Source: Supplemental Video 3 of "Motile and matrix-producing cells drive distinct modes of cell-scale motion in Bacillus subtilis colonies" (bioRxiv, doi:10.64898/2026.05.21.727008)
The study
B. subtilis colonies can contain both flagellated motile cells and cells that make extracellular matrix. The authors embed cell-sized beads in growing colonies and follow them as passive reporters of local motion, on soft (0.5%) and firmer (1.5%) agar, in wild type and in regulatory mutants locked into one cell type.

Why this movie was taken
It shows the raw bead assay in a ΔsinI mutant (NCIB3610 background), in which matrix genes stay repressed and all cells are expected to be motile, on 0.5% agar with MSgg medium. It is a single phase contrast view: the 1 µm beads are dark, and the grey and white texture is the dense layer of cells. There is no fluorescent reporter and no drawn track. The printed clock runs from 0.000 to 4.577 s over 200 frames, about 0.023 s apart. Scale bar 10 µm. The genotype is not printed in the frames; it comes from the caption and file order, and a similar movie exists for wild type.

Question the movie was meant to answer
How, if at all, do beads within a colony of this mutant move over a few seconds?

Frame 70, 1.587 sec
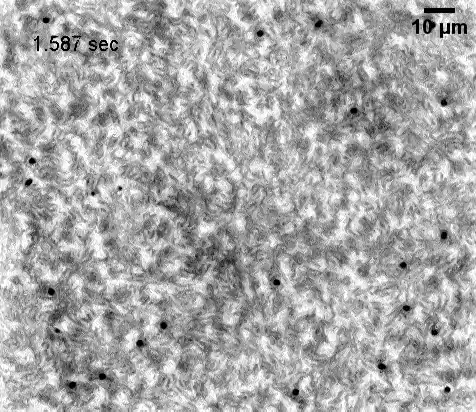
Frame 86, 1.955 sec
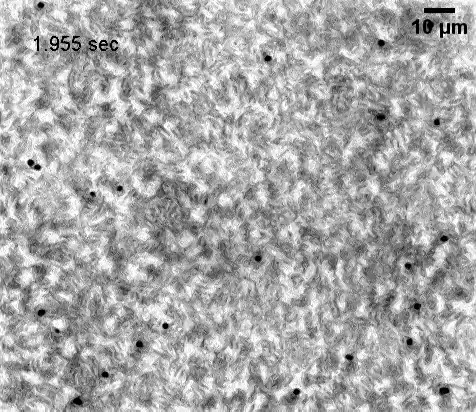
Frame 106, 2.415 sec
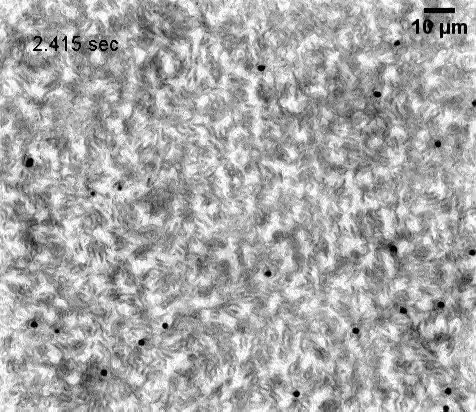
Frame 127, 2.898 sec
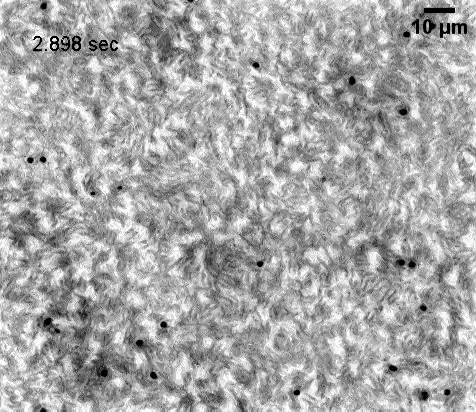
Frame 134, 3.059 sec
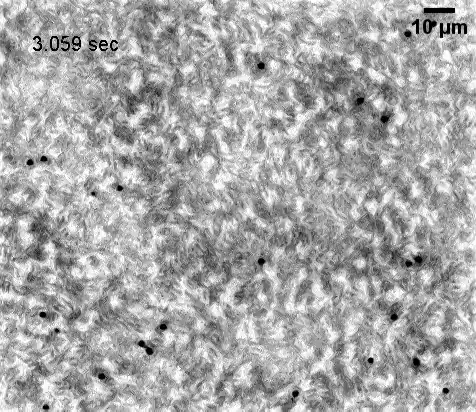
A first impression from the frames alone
A mobile bead enters a dark patch of the cell layer and stays in or returns to it for about 3 s. Seen in the sheets: the dark patch is present before any bead is in it. A bead travels in diagonally by about 1.29 s. My likeliest tracing keeps it within roughly 15 by 20 µm until the end, including a trip of about 14 µm upward near 2.6-2.8 s and a return. From about 3.06 s it stays within about 6 by 6 µm for 1.5 s while still shifting by micrometres, so it is not stuck. Inference: with the speeds and heading memory in the notes, a typical mobile bead should spread over more than 10 µm in that time. The patch may be a slower, denser or deeper pocket, or a weak recirculating flow that retains cargo. The notes describe this bead's turns but not its long residence or its match with the patch.

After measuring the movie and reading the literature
Beads linger in swarms, not only at dark patches
In a swarm of motile bacteria one bead did hover for about three seconds at a fixed dark patch, but 3 of 14 other long-tracked beads also lingered nearly as tightly, one of them in a bright area, so lingering looks like a general habit of beads here rather than something the patch is shown to cause.

In this ΔsinI swarm, cells push beads along headings that are largely forgotten within about 0.2 s, so a mobile bead should wander. The first reader saw one bead enter a dark area at 1.3 s and stay or return for three seconds, and wondered whether the patch retains cargo.

The path is right. One track covers all 200 frames and the nearby bead stays resolved at the suspect time. The patch is a fixed feature, present before the visit and with bead pixels excluded. From frame 131 the bead keeps within 7.6 x 6.6 µm for 1.6 s while still stepping at a median 28 µm/s.

Evidence for the patch should come first. The path overlaps dark areas more than randomly placed copies of it do (90% against 14%, p 0.005), but this bead was picked for that match. Mobile beads together favour dark areas marginally (p 0.045), and 2 of the 4 tightest dwells lie in the darkest quarter.

The evidence against is broader. The other two of those 4 dwells are in mid and bright areas, the brightest at the 91st percentile. Neither confinement nor bead speed varies with darkness over the field. Cell texture at the dwell site decorrelates normally during the dwell. The same bead had moved freely within the same patch at frames 57-112. The path reverses its sense of turning, so a stable vortex is unlikely, though I could not map the flow: block matching failed its check against beads.

Is lingering chance? For this bead's dwell, searched over 15 beads, simulated walks give 0.05-0.39 depending on the step source. But 4 of 15 beads dwell within Rg 2.75 µm, and none of 250 simulated sets did so in any setting. So the reader was right that such dwells exceed simple heading memory, although that threshold was chosen after the fact. Lingering here seems intermittent and shared by several beads, not shown to depend on the patch. Its cause is untested. A loose local hold on this bead remains possible, since its negative velocity correlation is matched in only 1 of 180 overlapping windows of other beads.

In the wide-field ΔsinI movie 7 of 162 mobile tracks have as tight a window, but only 2 keep moving at 10 µm/s or more (rough tracking).

The paper describes diffusive motion with directed spells, and Fig S6 draws a path with compact knots between runs. The nearest published case is the sticking and jetting of nanorods above B. subtilis swarms. What remains is small: a bead-scale example of known lingering, with an unproven tie to a dark patch.

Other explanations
(a) Patch is a slower, denser or deeper pocket that retains beads, about 12%. For: the 0.005, 2-of-4 and 0.045 results above; bead 4 slower over the darkest tenth (25.5 against 38.3 µm/s, confounded with time); texture in the dwell block decorrelates a little slowly in f1-56 (89th percentile of blocks, lag 2), before the dwell; brightness and local contrast correlate (rho -0.24). Against: during the dwell the block is ordinary (61st and 52nd percentile at lags 1 and 2); no field-wide link of brightness with bead speed or texture decorrelation. Needed test, not possible here: depth imaging.
(b) Loose local tether or obstacle, about 10%. For: plateaued MSD; velocity correlation -0.25 at 0.14 s, matched or exceeded in 1 of 180 overlapping windows of other beads (bead 15). Against: steps of 28 µm/s continue.
(c) Long-lived vortex, about 5%. Against: 0.6 net turn with reversals; net swept area 18 of 42 µm². The needed flow map could not be made: block matching failed against bead velocities (r 0.15, 0.08).
(d) Pure memory-limited random walk, about 3%: can produce bead 4's dwell, not 4 such beads in 15.
(e) Identity swap, or the bead's own shadow making the patch: rejected.
Low-probability remainder not assigned. What the patch is (thickness, defocus, illumination, agar) is unknown.

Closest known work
PMC6881698 (opened), the nearest: B. subtilis swarm, gold nanorods alternate between 'sticking mode', lingering in a small area where swirls cancel, and 'jetting mode'. Same: transient lingering of a passive tracer in a swarm. Differs: 40 x 84 nm rods about 2 µm above a monolayer. Left as new: only that 1 µm beads within a ΔsinI layer linger too (4 of 15), which Fig S6 of the source may already show.
PMC9145994 (opened): superdiffusive microspheres in bacterial turbulence; microfluidic suspension.
PMC4613199 (opened): beads above B. subtilis swarm colonies used for vortex maps; no single-bead residence.
PMC7963483 (search abstract only): stress-induced multilayers in B. subtilis swarms; a lead for the patch, different condition.
PMC4598630 (search abstract only): labelled cells in swarms do Lévy walks.

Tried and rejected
Identity swap. Slow texture at the patch during the dwell. Rg or speed against darkness over all beads. Sustained vortex by turning and swept area. Block-matching flow map, discarded after failed validation. My own first account, pure chance wandering, was given up when 0 of 250 simulated sets gave four such dwells. The threshold 2.75 µm in that test was set after seeing the data. Video 1 tracking works only at the loose threshold; the stricter one found almost only static objects.

